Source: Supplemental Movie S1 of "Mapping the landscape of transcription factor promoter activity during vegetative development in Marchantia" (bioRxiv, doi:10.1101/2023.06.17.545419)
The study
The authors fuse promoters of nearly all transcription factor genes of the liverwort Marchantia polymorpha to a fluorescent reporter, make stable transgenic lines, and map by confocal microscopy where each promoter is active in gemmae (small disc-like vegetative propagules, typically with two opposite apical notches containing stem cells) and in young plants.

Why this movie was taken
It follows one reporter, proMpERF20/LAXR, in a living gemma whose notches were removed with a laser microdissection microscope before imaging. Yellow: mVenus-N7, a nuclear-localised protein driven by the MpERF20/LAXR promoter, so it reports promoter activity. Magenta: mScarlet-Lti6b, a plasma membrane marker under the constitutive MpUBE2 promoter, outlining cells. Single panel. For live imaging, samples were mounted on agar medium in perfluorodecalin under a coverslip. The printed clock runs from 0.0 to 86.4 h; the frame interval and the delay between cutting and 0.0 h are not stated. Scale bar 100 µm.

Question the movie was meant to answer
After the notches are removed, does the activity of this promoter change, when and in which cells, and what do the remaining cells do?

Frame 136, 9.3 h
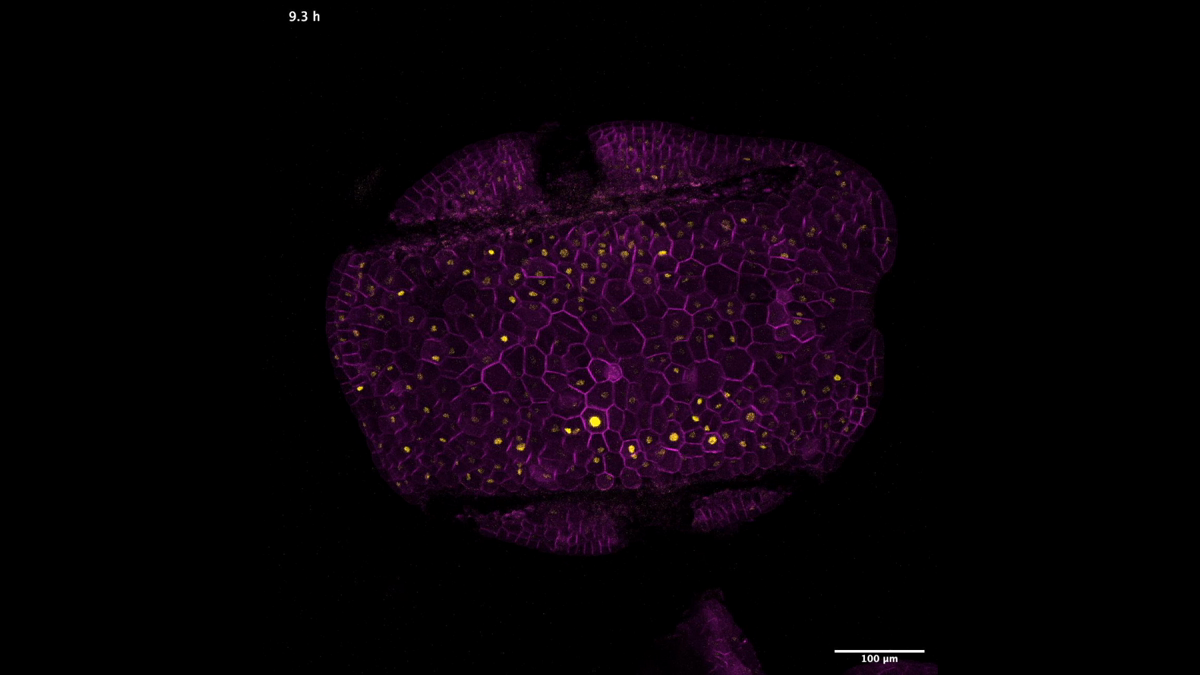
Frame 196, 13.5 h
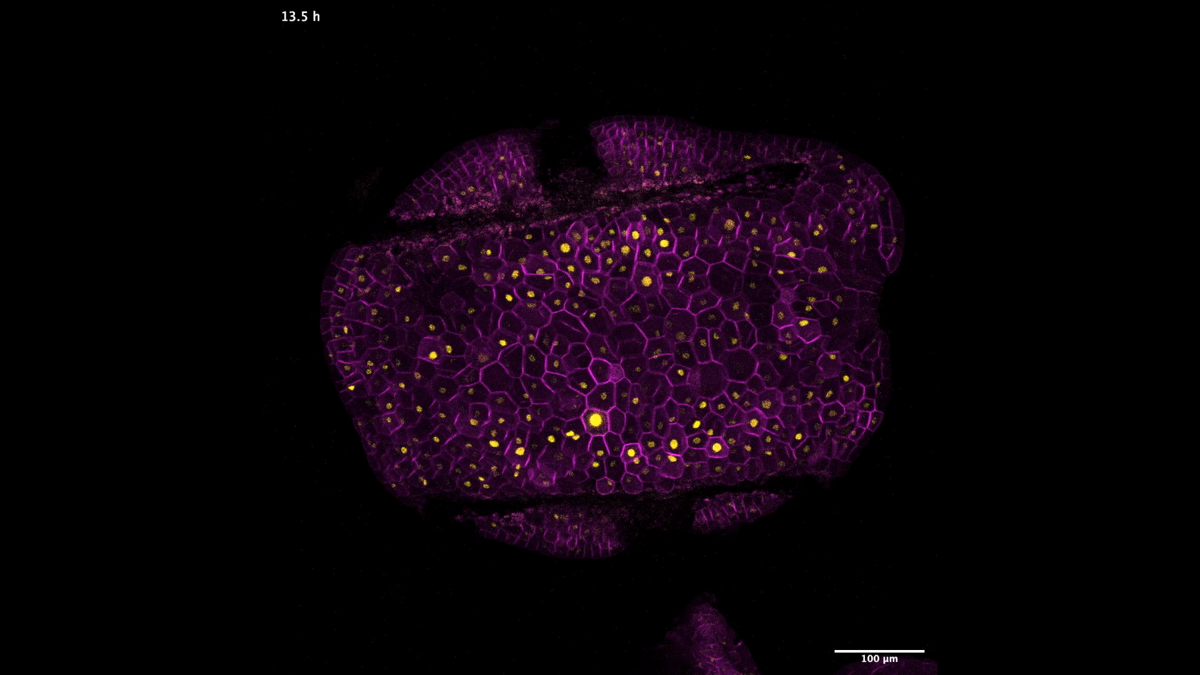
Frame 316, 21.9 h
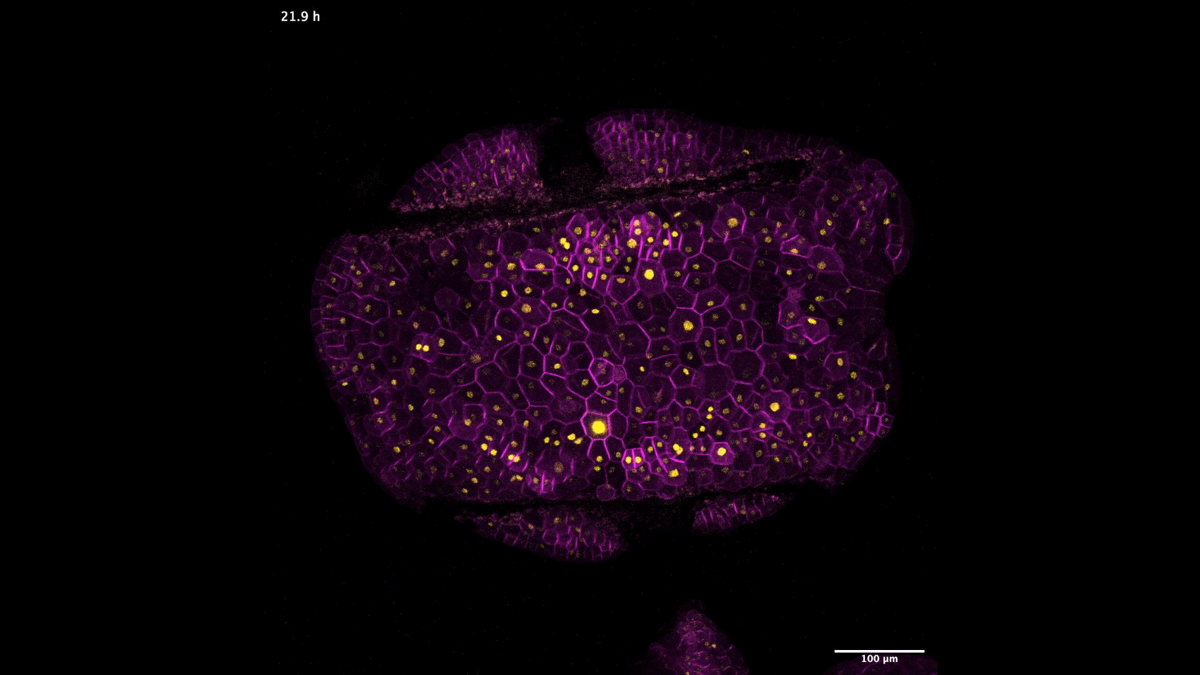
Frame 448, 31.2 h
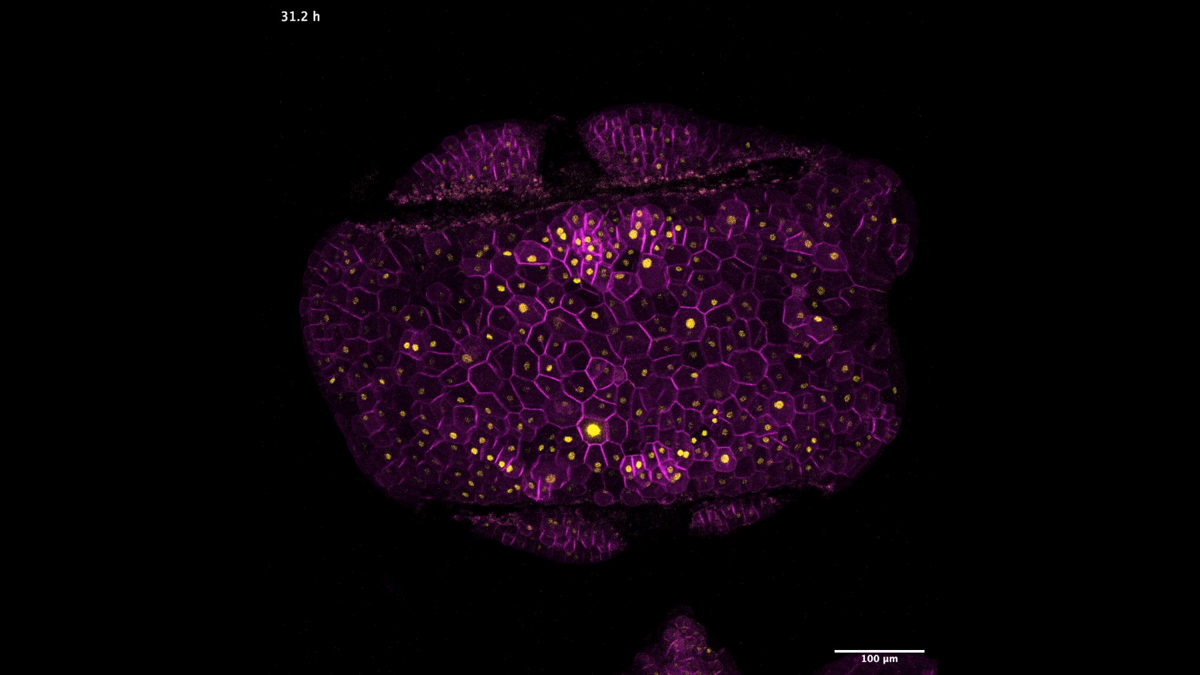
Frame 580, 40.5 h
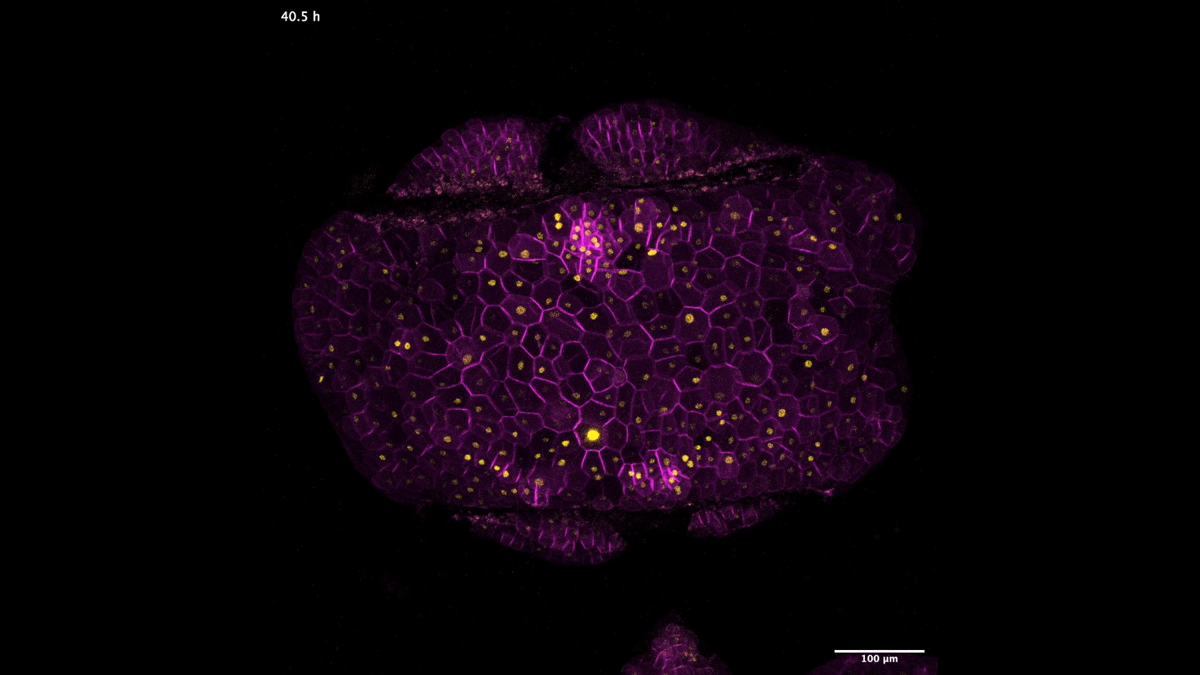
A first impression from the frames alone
Strongest promoter activity in a cell that never divides. Seen: the nucleus goes from faint to display-saturating between about 7 and 9 h, stays the brightest in the field to 86.4 h and never splits, while cells nearby divide from 15 h. The notes measured slower fading than in neighbours. Inference: extreme LAXR promoter output may belong to a distinct non-cycling cell type (for example a rhizoid precursor), a polyploid nucleus with more transgene copies, or a cell arrested before division. It separates promoter strength from proliferative fate.

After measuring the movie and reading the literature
Brightest regeneration-gene reporter sits in undivided cell
In one cut liverwort propagule, the single cell that switched on a regeneration-gene reporter most strongly never divided in 86 hours, although at least half of the other dozen brightest cells did; why it stayed undivided, and what type of cell it is, remain untested.

The cause cannot be tested from this movie: there is one gemma, no replicate, no rhizoid marker, no DNA or cell-cycle measurement, and the key nucleus is clipped. What can be tested is what the cell did.

After the notches are cut away, LAXR promoter activity appears in cells across the gemma. One cell near the lower cut responds far more than any other. It starts late, as the faintest of 58 detected nuclei at frame 91, then reaches the display ceiling by frame 115 (about 6.4 to 8 h) and ranks first in every frame sampled afterwards, at 11-16 times the median from frame 121 on, a minimum because of clipping.

It is not seen to divide. Mitosis elsewhere is unmistakable: nuclear signal spills out for one to three kept frames and two nuclei return, from about 14 h. This nucleus stays a single bright object in 375 of 375 kept frames.

The claim of slower fading fails. The unclipped halo falls to 0.30 of its frame-316 level by frame 856, as neighbours do (0.29).

Does this separate promoter strength from fate? For one cell, yes; for the tissue, the evidence is mixed. By eye, about 9 of the 12 brightest nuclei divided; an automatic detector, which misses some divisions, finds 6 of 12 against 21 of the other 207 (p=0.001). But ranks 13-36 are not enriched (2 of 24), brightness shows no graded link to division over all 219 nuclei (p=0.32), and with position included its effect is uncertain. So most of the very brightest cells divide and this one does not; a general rule either way is not shown.

The nucleus was already about three times the median area before clipping. Rhizoid precursors have large, prominent nuclei and lie along the midline, so that is my leading guess, at 0.45. Against it, no rhizoid emerges, the membrane signal gives no support, and 5 of 12 measured large nuclei do divide. The source itself says proximal precursors can de-differentiate. A stalled, partly reprogrammed cell, as in moss pairs, an ordinary extreme, or polyploidy remain open.

The source shows the cell in Fig. 6b at 12 and 48 h without comment, and its published version adds none in the passages read. The original LAXR paper was not opened. This is a real, unreplicated single cell, of modest interest. Several gemmae with an unsaturated reporter, a rhizoid marker and a cell-cycle reporter would settle it.

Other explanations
(a) Partly reprogrammed cell stalled before division: about 0.2. FOR: thresholded area falls from 208 px (frame 316) to 89 (1237); in moss pairs the cell that does not become a stem cell enlarges, then shrinks its nucleus. AGAINST: clipping means shrinkage cannot be told from fading; the nucleus was large by 7 h. Not testable here.
(b) Ordinary extreme of cell-to-cell variation, depth or position, with no link between brightness and fate: about 0.2. FOR: one cell only; no graded brightness-fate trend over 219 nuclei. AGAINST: at least 2x the second-brightest at frames 121-1237 despite clipping, and a nucleus larger than any of the compared ones before clipping.
(c) Polyploid nucleus: about 0.12. FOR: large nucleus. AGAINST: copy number alone would need several doublings for over 14x the median. No DNA measurement.
(d) Artefact or hidden division: about 0.03. The signal starts faint, moves with its cell and stays one object.
(e) Fusion with the right-hand neighbour, whose shared wall blurs late: unlikely; a faint separate nucleus is seen there.

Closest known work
Nearest opened: PMC11132968 (passages), the published version of the source: same experiment, induction then division, no mention of this cell. What is left as new is only the single-cell description: the strongest responder did not divide. 
PMC10952768 (passages): rhizoid precursors have large prominent nuclei; notch excision gives a burst of division; no LAXR brightness-fate comparison in the passages read. 
PMC5432521 (passages): moss cell pairs in which both nuclei enlarge but one cell may not proceed; same principle, different plant and reporter. 
PMC13320805 (passages): Marchantia laser ablation; no LAXR passage surfaced. 
Ishida et al. 2022 (the LAXR paper): not returned by checks or 25, not opened, so it may already show such cells.

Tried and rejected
My own first reading that brighter cells divide more often across the tissue: narrowed, since the automatic count over 219 nuclei shows enrichment only in the top dozen and no graded trend, and position may explain it. Slower fading: clipping effect. Early responder: it was the dimmest detected nucleus at frame 91. Hidden division: none by a measurement that catches neighbours' mitoses. Nuclear size as predictor of non-division: rejected, 5 of 12 large nuclei divide. Interior membrane signal as rhizoid sign: did not discriminate. Scale-bar calibration failed, so sizes are in pixels.

